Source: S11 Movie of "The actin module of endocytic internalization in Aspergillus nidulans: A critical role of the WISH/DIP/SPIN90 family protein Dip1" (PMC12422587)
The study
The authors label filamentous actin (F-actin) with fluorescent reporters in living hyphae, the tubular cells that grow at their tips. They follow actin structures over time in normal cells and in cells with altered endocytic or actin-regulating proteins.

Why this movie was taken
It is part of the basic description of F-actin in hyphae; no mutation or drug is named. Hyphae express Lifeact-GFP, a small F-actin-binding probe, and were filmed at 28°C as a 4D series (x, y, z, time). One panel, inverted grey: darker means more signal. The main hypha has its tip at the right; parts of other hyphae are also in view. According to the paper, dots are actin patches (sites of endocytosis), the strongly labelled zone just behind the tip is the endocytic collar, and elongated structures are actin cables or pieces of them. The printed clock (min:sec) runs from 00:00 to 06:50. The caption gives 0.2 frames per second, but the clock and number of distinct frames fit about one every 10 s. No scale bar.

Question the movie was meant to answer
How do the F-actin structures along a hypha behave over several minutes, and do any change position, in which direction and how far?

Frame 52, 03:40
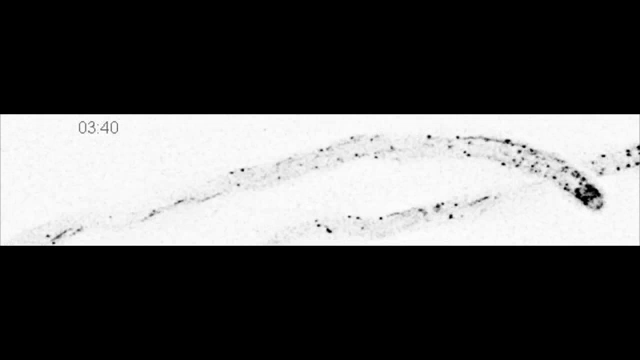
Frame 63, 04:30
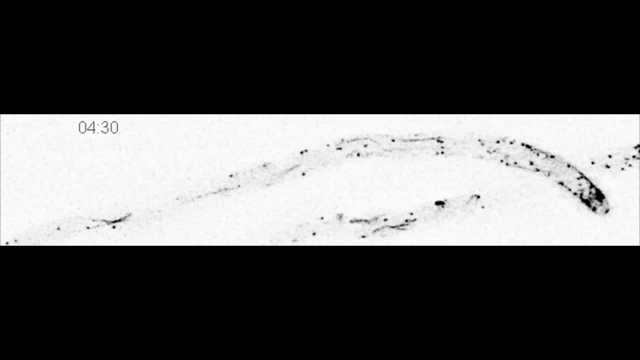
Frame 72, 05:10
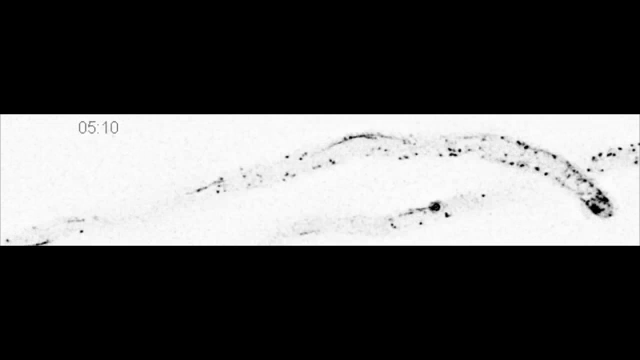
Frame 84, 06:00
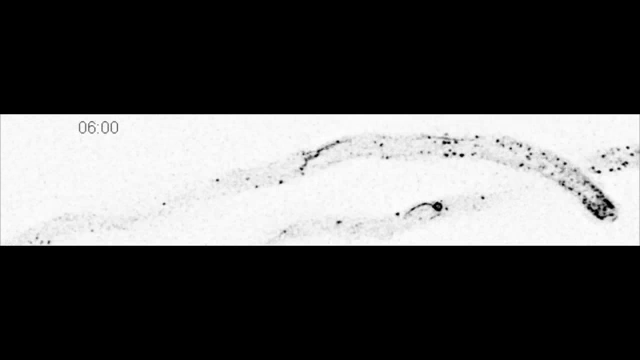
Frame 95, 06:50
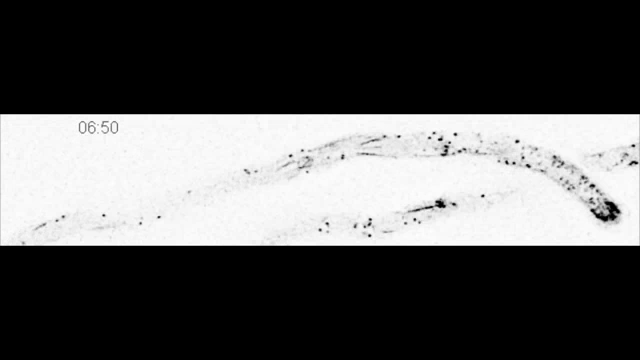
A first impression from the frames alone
A tipward cable piece meets a rearward cable; the joined structure kinks, stalls and comes apart. Frames: a short rod moves toward the tip from about 05:00 while a denser cable slides back from the bend. They meet or overlap by 05:50, form a kinked slanting cable at 06:00, compact into a knot by 06:20, loosen at 06:30 and are several fine strands by 06:50, with little net displacement. Knowledge: rearward cable flow fits formin assembly at the tip; tipward transport of a whole piece does not. Inference: antiparallel filaments may crosslink and be pulled by myosin until they unbundle, so encounters between pieces could be one way hyphae dismantle or re-sort cables. Chance overlap in projection followed by independent disassembly is the main alternative.

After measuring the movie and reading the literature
Two oppositely moving actin pieces meet; one stalls
In one fungal hypha a short actin rod moving toward the tip meets a denser actin cable moving away from it, and the cable then hooks, stops for about 40 seconds and frays; this followed only one of the two meetings seen, and a cable in another movie hooked and frayed with no visible oncoming piece, so contact need not be the cause.

What could not be tested comes first: only a flat image is published, so contact in depth is unknown; myosin and filament polarity are not imaged; and stalls of isolated cables were not counted systematically.

Hyphae of Aspergillus nidulans shed pieces of actin cable, 'actin worms', that usually crawl away from the tip. The first reader saw one rod going the other way, meeting a rearward cable, after which the joined structure kinked, stalled and came apart.

The observation holds, as one event in one hypha. After removing repeated frames and straightening the hypha, two diagonals converge in the kymograph at 05:50. The rod advances about 20-23 px per 10 s, roughly 0.25 um/s; the cable retreats at 11-14 px per 10 s, about 0.13-0.17 um/s (inferred scale). Afterwards the cable's leading edge stays at 284-288 px for 40 s while its trailing edge closes in, and it passes from fork to hook, knot, hairpin and fine strands. Two earlier worms crossed this stretch without stopping, so there is no fixed obstacle.

The interpretation, that encounters crosslink and dismantle cables, is not supported: 1 of 2 apparent meetings in this movie was followed by a stall. In the other, near 04:20, the cable forks and continues rearward, though that partner is faint. In S10 a cable with no visible tipward partner hooks, holds its leading edge for about 40 s while the trailing edge catches up, then splits and frays; thin strands in its path make this an imperfect control. Here the cable had already slowed, paused and shortened before contact. The paper describes worms shrinking from the trailing end. So hooking and fraying probably belong to a worm's ordinary behaviour. Against my reading, the lasting stall starts within one frame of the rod's arrival, which keeps a causal role open at about one in five or less.

A septal tangle is a weaker rival: Neurospora cables condense into rings and Aspergillus myosin strings coalesce and disperse, but no ring forms here.

The source paper, the nearest known work, calls the tipward piece exceptional and plots it: Fig 4G is this movie's kymograph, with arrowheads on both tipward pieces, one running up to the rearward cable. The passages found do not mention the meeting or stall. I found no published fungal case of such an encounter, but searches covered titles and abstracts only.

Verdict: a real, unremarked detail of a published trace, with internal counterexamples to the proposed mechanism.

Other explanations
1. Contact with an opposite-moving piece tangles and stops the cable (about 20%). For: timing and place coincide within one frame; forked front with the rod end about 5 px away at 05:50; two earlier worms cross here freely. Against: 1 of 2 apparent meetings stalled; S10 shows a similar sequence without a visible oncoming piece; flat image without depth; the rod is not followed after 05:50 and may have passed through; pause and slowing preceded contact. 
2. Start of a septal actin tangle (about 8%). For: Neurospora assembles cortical cables into a tangle before the septum; A. nidulans MyoB strings coalesce, may disperse and re-form elsewhere. A column of patches at s about 440 persists late in the movie. Against: the knot lasts under a minute and becomes longitudinal strands; no ring forms at this place before the movie ends. Nuclei and myosin are not imaged, so untested. 
3. Duplicate frames, drift or display artefact (under 2%): excluded by checks. 
The remaining few percent is other local causes (a bend, an organelle), untested. Myosin pulling and antiparallel crosslinking are pure inference: polarity and myosin are not imaged here, and the paper reports that worms lack tropomyosin.

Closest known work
Nearest: PMC12422587 (source, opened): same cell, plotted in Fig 4G; tipward movement reported. Left as new: only that one meeting coincides with a hook, a 40 s stall and fraying. 
PMC3281053 (opened, passages): A. nidulans MyoB-GFP strings coalesce, can disperse and re-form elsewhere, and move off after septation; differs in being myosin II at septation, with no head-on encounter in the passages read. 
PMC4011870 (opened, passages): Neurospora septal tangle of cortical cables labelled by Lifeact; condenses to a ring over minutes, unlike here. 
PMC4860496 (opened, passages): A. nidulans tip cables and their disassembly linked to microtubules; no cable encounter in the passages read. 
PMC6200392 (abstract in search only): antiparallel microtubules stall on end collision; a different polymer.

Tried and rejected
An automatic track of the rod past 05:50 jumped onto the dense cable, so I do not claim it passed through. Automatic tracks of two earlier worms merged into one; I used segment extents. The first S10 and S19 kymographs were spoiled by letterbox bars and redone (S10 in 24, S19 in 28). Direction correlation gave mainly rearward movement in this movie and little or outward movement in S10; it is too coarse to exclude a faint tipward piece, so S10's lack of a partner rests on kymograph and frames. In S19 and S20 (srv2 mutant) worms converge, zigzag and end, but I found no clear head-on meeting. Searches on cable encounters found no fungal report.

